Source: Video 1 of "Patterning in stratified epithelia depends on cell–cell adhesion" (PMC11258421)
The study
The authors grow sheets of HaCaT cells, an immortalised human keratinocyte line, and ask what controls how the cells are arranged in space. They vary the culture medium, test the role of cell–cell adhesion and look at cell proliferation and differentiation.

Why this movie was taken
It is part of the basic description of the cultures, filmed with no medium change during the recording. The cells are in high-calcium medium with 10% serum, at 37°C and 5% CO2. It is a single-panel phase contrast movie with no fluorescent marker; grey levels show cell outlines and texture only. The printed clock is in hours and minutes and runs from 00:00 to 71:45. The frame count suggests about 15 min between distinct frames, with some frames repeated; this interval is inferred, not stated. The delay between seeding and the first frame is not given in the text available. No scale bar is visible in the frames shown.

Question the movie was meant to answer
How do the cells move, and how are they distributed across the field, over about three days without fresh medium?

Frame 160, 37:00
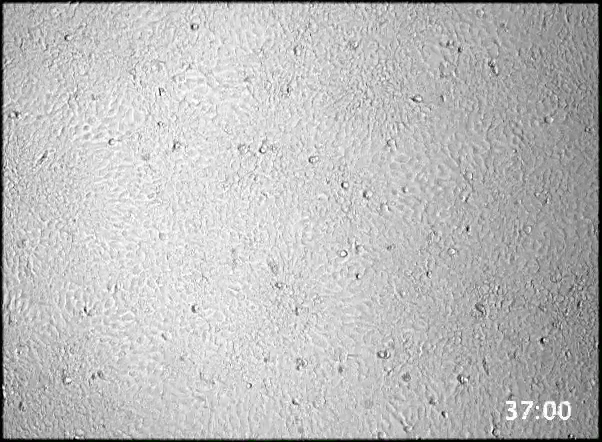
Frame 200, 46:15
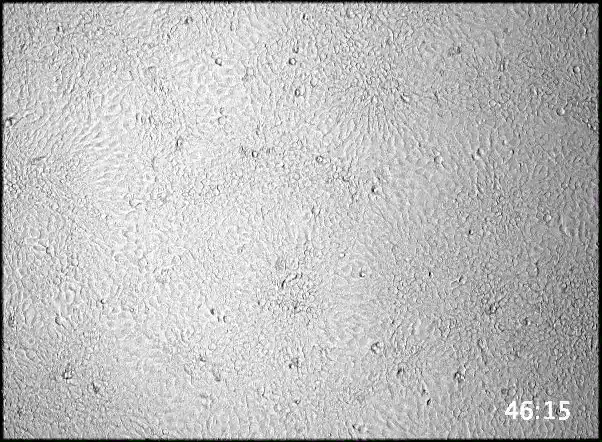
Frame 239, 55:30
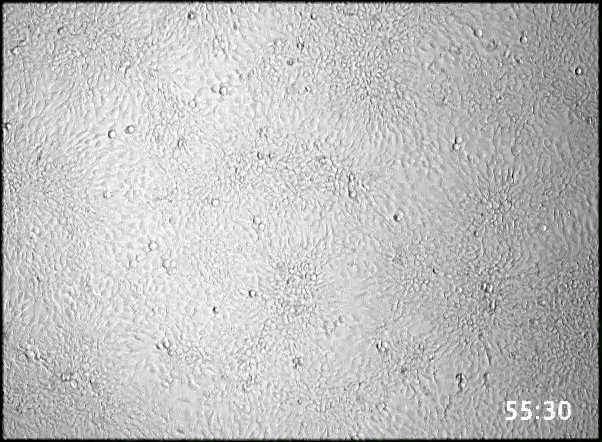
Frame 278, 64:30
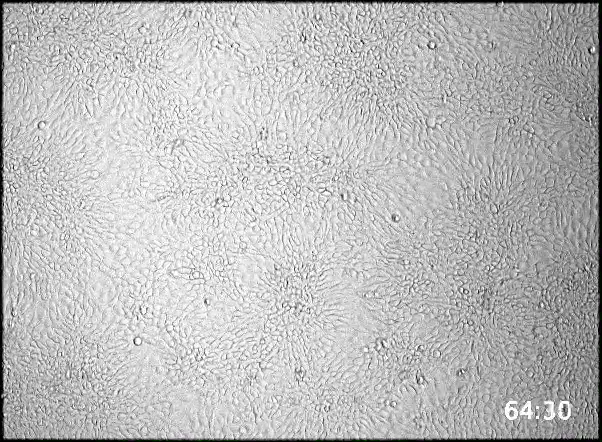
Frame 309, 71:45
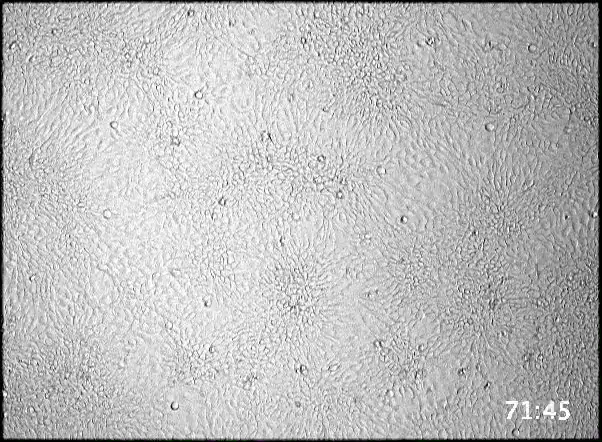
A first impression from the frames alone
Crowded foci multiply between existing ones and do not merge, suggesting a selected spacing. Frames: the upper focus and the first patch below the centre are joined by others at 46:15 to 55:30. More small-celled patches become clear from about 60:15 in the territory between them, while the established foci keep their places to 71:45. No two foci are seen to fuse. Established knowledge: aggregates driven only by attraction or surface tension usually coarsen, with fewer and larger domains over time. Inference: each focus may have a limited catchment, set by competing pulls through cell junctions, by substrate grip, or by a short-range activator with longer-range inhibition. New foci could then insert where the gap is wide enough. Sharper focus after 61:30 may exaggerate how late some of them appear.

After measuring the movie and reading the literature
Late skin-cell patches often start as faint crowding
In one field of a skin-cell sheet left in old medium for three days, more crowded patches become visible, and 4 of the 6 late patch sites I tested were already somewhat denser than average before 48 hours, but counts by different methods disagree, so how many patches are truly new is not settled.

Tests this finding needs and does not have: labelled nuclei, each patch tracked, wide fields and repeats. None can be run here. What follows concerns one field of one culture.

The first reader saw crowded patches increase between 37 and 72 hours without fusing, and inferred a selected spacing. More patches are indeed visible at the end, and the authors' hand-drawn circles go from about 16 at 48 h to 23 at 72 h by my count.

Whether patches are inserted is uncertain. I used texture and bright spots as a stand-in for density. Relative counts disagree: one method shows no overall rise, while two rise from 15 to 19 and from 26 to 34. Counts on a fixed scale rise from 15 to 40, unevenly. Some of that is better focus, since sharpness and contrast rise together and share a step near frames 166-180.

The clearest test is by site. Of six sites circled only at 72 h, 4 of 6 were denser than average by more than half a standard deviation at about 42-45 h; two were not, and one of those never became dense. The group mean exceeds chance marginally in three windows (p 0.03-0.05, uncorrected), and not at frames 151-180 (p 0.15). The 13 longer-standing sites were all above average from frame 151. The map as a whole resembles its final form increasingly, 0.12 at the start and 0.83 by frames 166-210. Yet only 13 of 25 separate peaks at frames 181-210 lie near a final peak, so individual fixed positions are not established for all.

Cell flow converges on the later dense regions, with correlation up to 0.62, but only 0.12-0.30 with the change in density. It fits gathering and does not separate growth of old patches from insertion. Speed falls about sevenfold, partly perhaps from early jitter. That slowing prevents fusion is inference; fusion itself was not tracked.

A selected spacing is not shown by this field: there is no positive second autocorrelation peak, and peaks are more widely spaced but less regular than smoothed noise. The authors report about 300 um from wider nuclear images. Their adhesion simulations lose foci yet keep many, so lack of merging does not argue for inhibition.

Verdict: the increase in visible patches is real and drawn in the paper. Growth of faint existing patches is the likeliest account (about 55%), with some true insertion (25%) and focus (15%) as live rivals. Mechanism is untested.

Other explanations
(a) True insertion of some foci in gaps (about 25%). For: two relative counts rise (15 to 19; 26 to 34), 2 of 6 late sites had no early excess, and 21 of 34 final peaks had no peak within 20 px at f181-210. Against: h-maxima counts do not rise overall, and 33 of 34 final-peak positions were already above the mean at f181-210, although that measure starts at 19 of 34 in f1-20. Insertion need not imply a selected spacing.

(b) Better focus revealing foci already dense (about 15% as the main cause). For: sharpness and contrast rise together, including a joint step near f166-180. Against: flow converges on the later dense areas, although flow precision also depends on texture.

(c) Coarsening hidden by the short record (about 5%). V7 goes from 65 to 41 and V6 from 82 to 33 domains at frames 21-121, the first counts inflated by noise; later counts still fall, 49 to 41 and 46 to 33 from frame 51. Many foci persist, so attraction does not require visible coarsening, and absence of merging is not evidence for inhibition.

(d) Substrate or seeding unevenness pinning foci: untested. The start-to-end texture correlation of 0.12 argues weakly against it.

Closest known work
Only paper opened: PMC11258421 (the source). Same: this movie, more circles at 72 h, a reported spacing, an adhesion model with many foci. Left over as new: only the site-by-site timing, 4 of 6 late sites dense before 48 h, which is marginal.

Search abstracts only, not opened: PMC13752360 (attraction-driven cell aggregation with coarsening, other tissue); PMC7675981 (mesothelioma aggregates driven by myosin, not local proliferation); PMC8580425 (review of periodic anatomical patterns); PMC8759663 (bacterial aggregates that merge). They were not compared in detail.

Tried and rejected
Missing tests that could not be run, with no calls left: tracking each focus through time for fusion or splitting; flow at the six late sites; a focus-matched comparison of early and late frames; a texture null for V2. A check returned nothing and was redone. Fine maps gave NaN under the clock and were repaired. Darkening maps without background removal were dominated by an illumination gradient. Phase-randomised surrogates are given but weak, because image edges are not periodic. V2 darkness failed and was redone. V4 and V5 were not opened. The field is about 0.9 mm wide by the Fig S3 bar, too small for a spacing test.

